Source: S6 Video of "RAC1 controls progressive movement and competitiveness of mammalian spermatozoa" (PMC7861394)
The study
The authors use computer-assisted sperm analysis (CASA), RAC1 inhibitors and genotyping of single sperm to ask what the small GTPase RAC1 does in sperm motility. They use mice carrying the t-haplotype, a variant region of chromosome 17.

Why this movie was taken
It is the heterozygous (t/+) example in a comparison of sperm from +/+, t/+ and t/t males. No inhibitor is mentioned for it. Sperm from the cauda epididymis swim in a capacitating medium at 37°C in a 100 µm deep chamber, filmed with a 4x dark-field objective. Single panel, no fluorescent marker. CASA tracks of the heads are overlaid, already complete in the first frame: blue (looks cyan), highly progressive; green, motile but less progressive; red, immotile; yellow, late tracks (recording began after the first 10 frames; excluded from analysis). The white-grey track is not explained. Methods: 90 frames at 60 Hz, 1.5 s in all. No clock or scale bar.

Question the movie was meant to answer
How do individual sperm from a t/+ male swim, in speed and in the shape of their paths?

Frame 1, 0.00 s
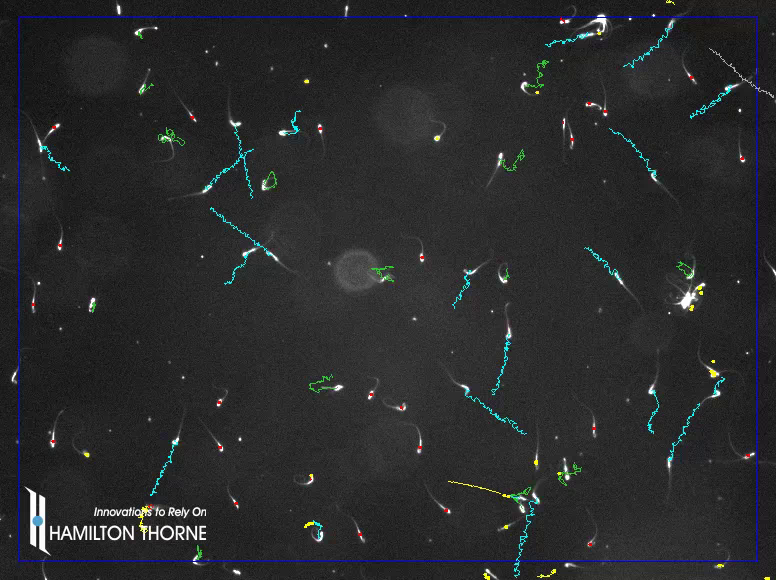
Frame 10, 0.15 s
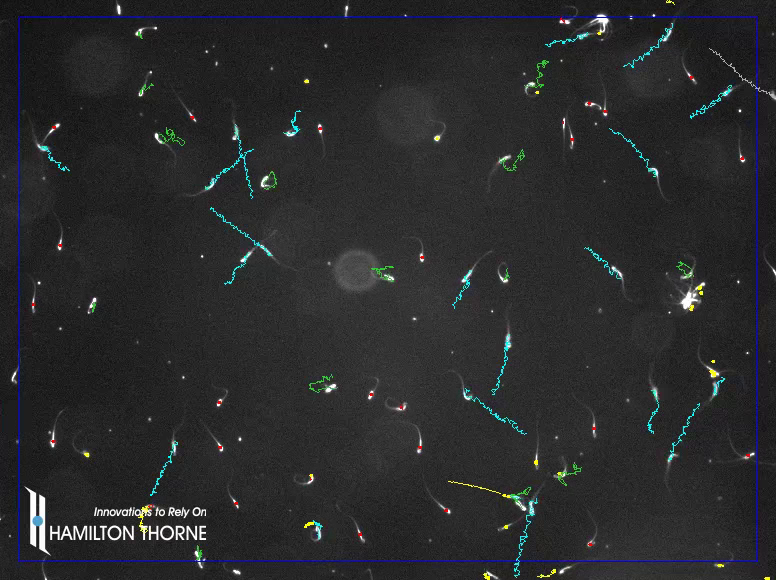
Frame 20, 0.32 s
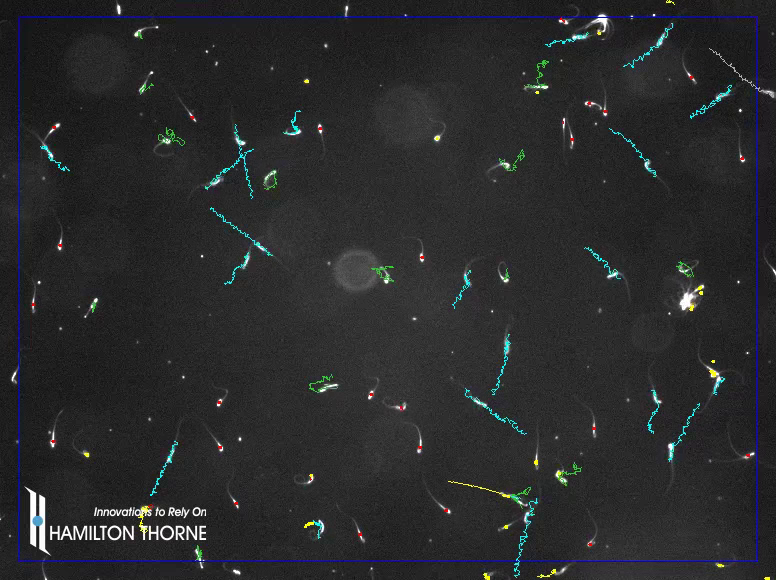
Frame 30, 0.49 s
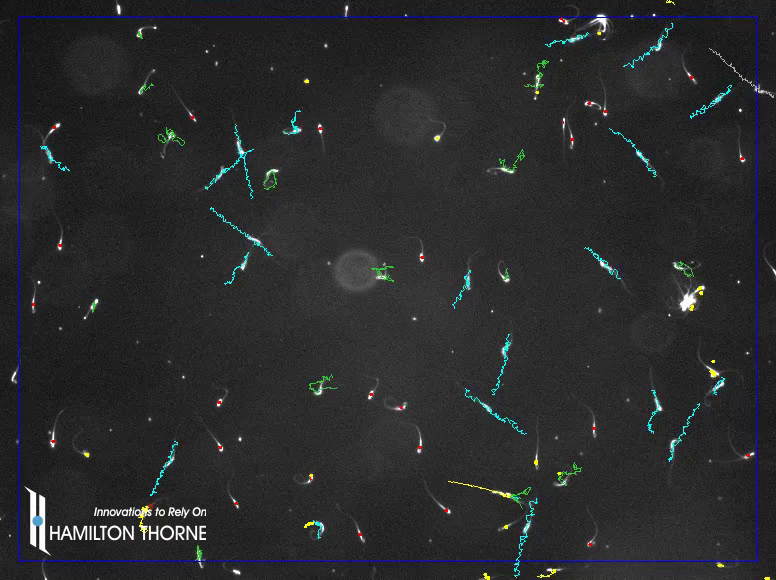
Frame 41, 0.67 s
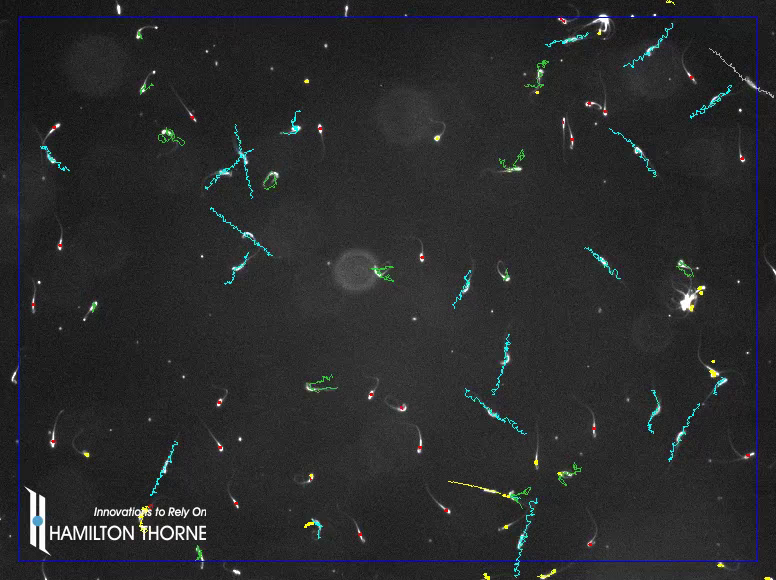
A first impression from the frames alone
The smooth straight swimmer may be a hooked cell that switched mode, with its track split or swapped between cells. Seen: up to about 0.2 s a compact, bent cell lies at the start of the late track. At about 0.25 to 0.37 s an elongated body is in the same place, and a straight swimmer then leaves along the late track. By about 0.64 s another bright curved cell occupies the looped track. Inference: either one sperm changed from hooked to straight swimming within a few tenths of a second, or two sperm overlapped and CASA linked parts of both. A real switch would mean poor steering is a temporary state rather than a fixed property of a cell. A linking error would affect how both are scored.

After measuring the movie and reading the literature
Two crossing sperm, one broken computer track
The smooth straight swimmer was never the hooked cell: two sperm are visible from the first frame, and the tracking software seems to have dropped the straight one as they overlapped and picked it up again as a new "late" track.

What could not be tested comes first: CASA's track identities, start frames and overlay-free frames are not available, so the cause of the broken track is inferred from one event.

The question was whether a hooked, poorly steering sperm from a t/+ male became a smooth straight swimmer within a few tenths of a second. It did not. Two sperm are present from the first frame.

With the overlay filled in, a thin bar at about (522, 498) and a compact folded cell about 10 px below it are separated by a dip in brightness in 9 of 9 early frames. The thin body slides left at once; the compact one stays. A kymograph follows the swimmer's front from frame 1 to 90 as one unbroken edge at about 0.8 px per frame. A line fitted to frames 30-90, run backwards, lands within about 3.5 px of the early front. The "elongated body" is the swimmer trailing over the compact cell. The compact cell moves left to about x = 504-508, turns back and remains on the green loop, always behind the front.

A green track starts on the compact cell. A short cyan track starts on the swimmer and stops about 10 px later, where the yellow track takes over. Thresholding at 135 gives two blobs in frames 1-8, a merged blob or no detected swimmer in frames 9-17, then two again from frame 18, apart from 28-29. That fits a track lost in the overlap and restarted as "late". At a threshold of 80 the bodies join even in frames 1-2, so this imitates CASA only roughly. A few swapped points cannot be excluded.

Broken tracks are ordinary here. Of 13 longer late tracks examined in four movies, 10 appear to continue an ordinary track of the same cell, in S5, S6, S7 and S8. Only about 4 of these 10 involved another cell or the logo, so crossing is not the general cause, and flicker may have contributed here. Before the break 4 were progressive, 4 less progressive and 2 immotile by colour, which does not favour selective loss of straight swimmers.

The paper excludes late tracks and motile tracks under 45 points, so this one swimmer is probably missing from the data. Its genotype figures and table pool sperm and show no track breaks. Such errors at crossings are well described; the nearest paper opened is PMC12912684. Nothing biological is left as new. This movie gives no evidence that poor steering is a temporary state; nor, at 1.5 s, can it show that it is permanent.

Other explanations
1. One sperm switched from hooked to straight swimming: under 2%. Against: both cells are visible from frame 1 and persist to frame 90.
2. The two cells exchanged roles during overlap: about 2%. For: they touch or merge at about frames 9-17 and again at 28-29. Against: the front stays ahead of the compact body (frame 24: front 497.5-506.5, compact 517.5-527.5; frame 36: 487-499 v 504-509.5), with no jump.
3. CASA swapped identities, so green contains part of the swimmer: about 3%. The knot of the green track is too dense to exclude a few swapped points; its ends match the compact cell.
4. Track split by head flicker, not overlap: about 7%. For: breaks without crossing occur in other cells, and at 135 the swimmer itself is undetected in some of frames 9-17. Both causes may act together.
5. Swimmer arrived late from another depth: rejected as stated, since it is in view from frame 1; it is dimmer at first, so some depth difference is possible.
6. Spliced or repeated frames: rejected; frame differences are steady at 4.8-5.0.

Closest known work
Nearest: PMC12912684 (passages opened). It states that CASA uses dilution and 1-2 s windows to avoid tracking errors when sperm cross paths, and that linking rules decide whether a track is continuous or fragmented. Same error; differs in being a general evaluation of crowded movies, not t-haplotype mice.
PMC12737012 (passages opened): identity fragmentation after occlusion, corrected with a Kalman filter, on the VISEM videos.
PMC5864867 (passages opened): human sperm tracked through collisions and occlusions; tracks end after too many missed observations.
PMC4354980 (passages opened): individual mouse sperm change trajectory abruptly by sparse rolling or release from attachment: a real version of the rejected "switch", not seen here.
PMC9508062 (abstract opening only): t-haplotype sperm subpopulations.
Left as new: only that this known error occurs in these particular movies; nothing biological.

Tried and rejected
The position-gated centroid of the swimmer was set aside as main evidence because its gate follows the predicted speed. A possible early speed change was not pursued: confounded by gate, flicker and overlap. The colour-touch count first made S8 look negative; looking at the frames reversed that. "Crossing" as the general cause of late tracks was rejected: about 6 of 10 breaks had none. Three of the 13 late tracks are not clear splits: a clump and a crowded pair of cells in S6, and a lone S7 cell with no other track. S10 Video could not be opened.

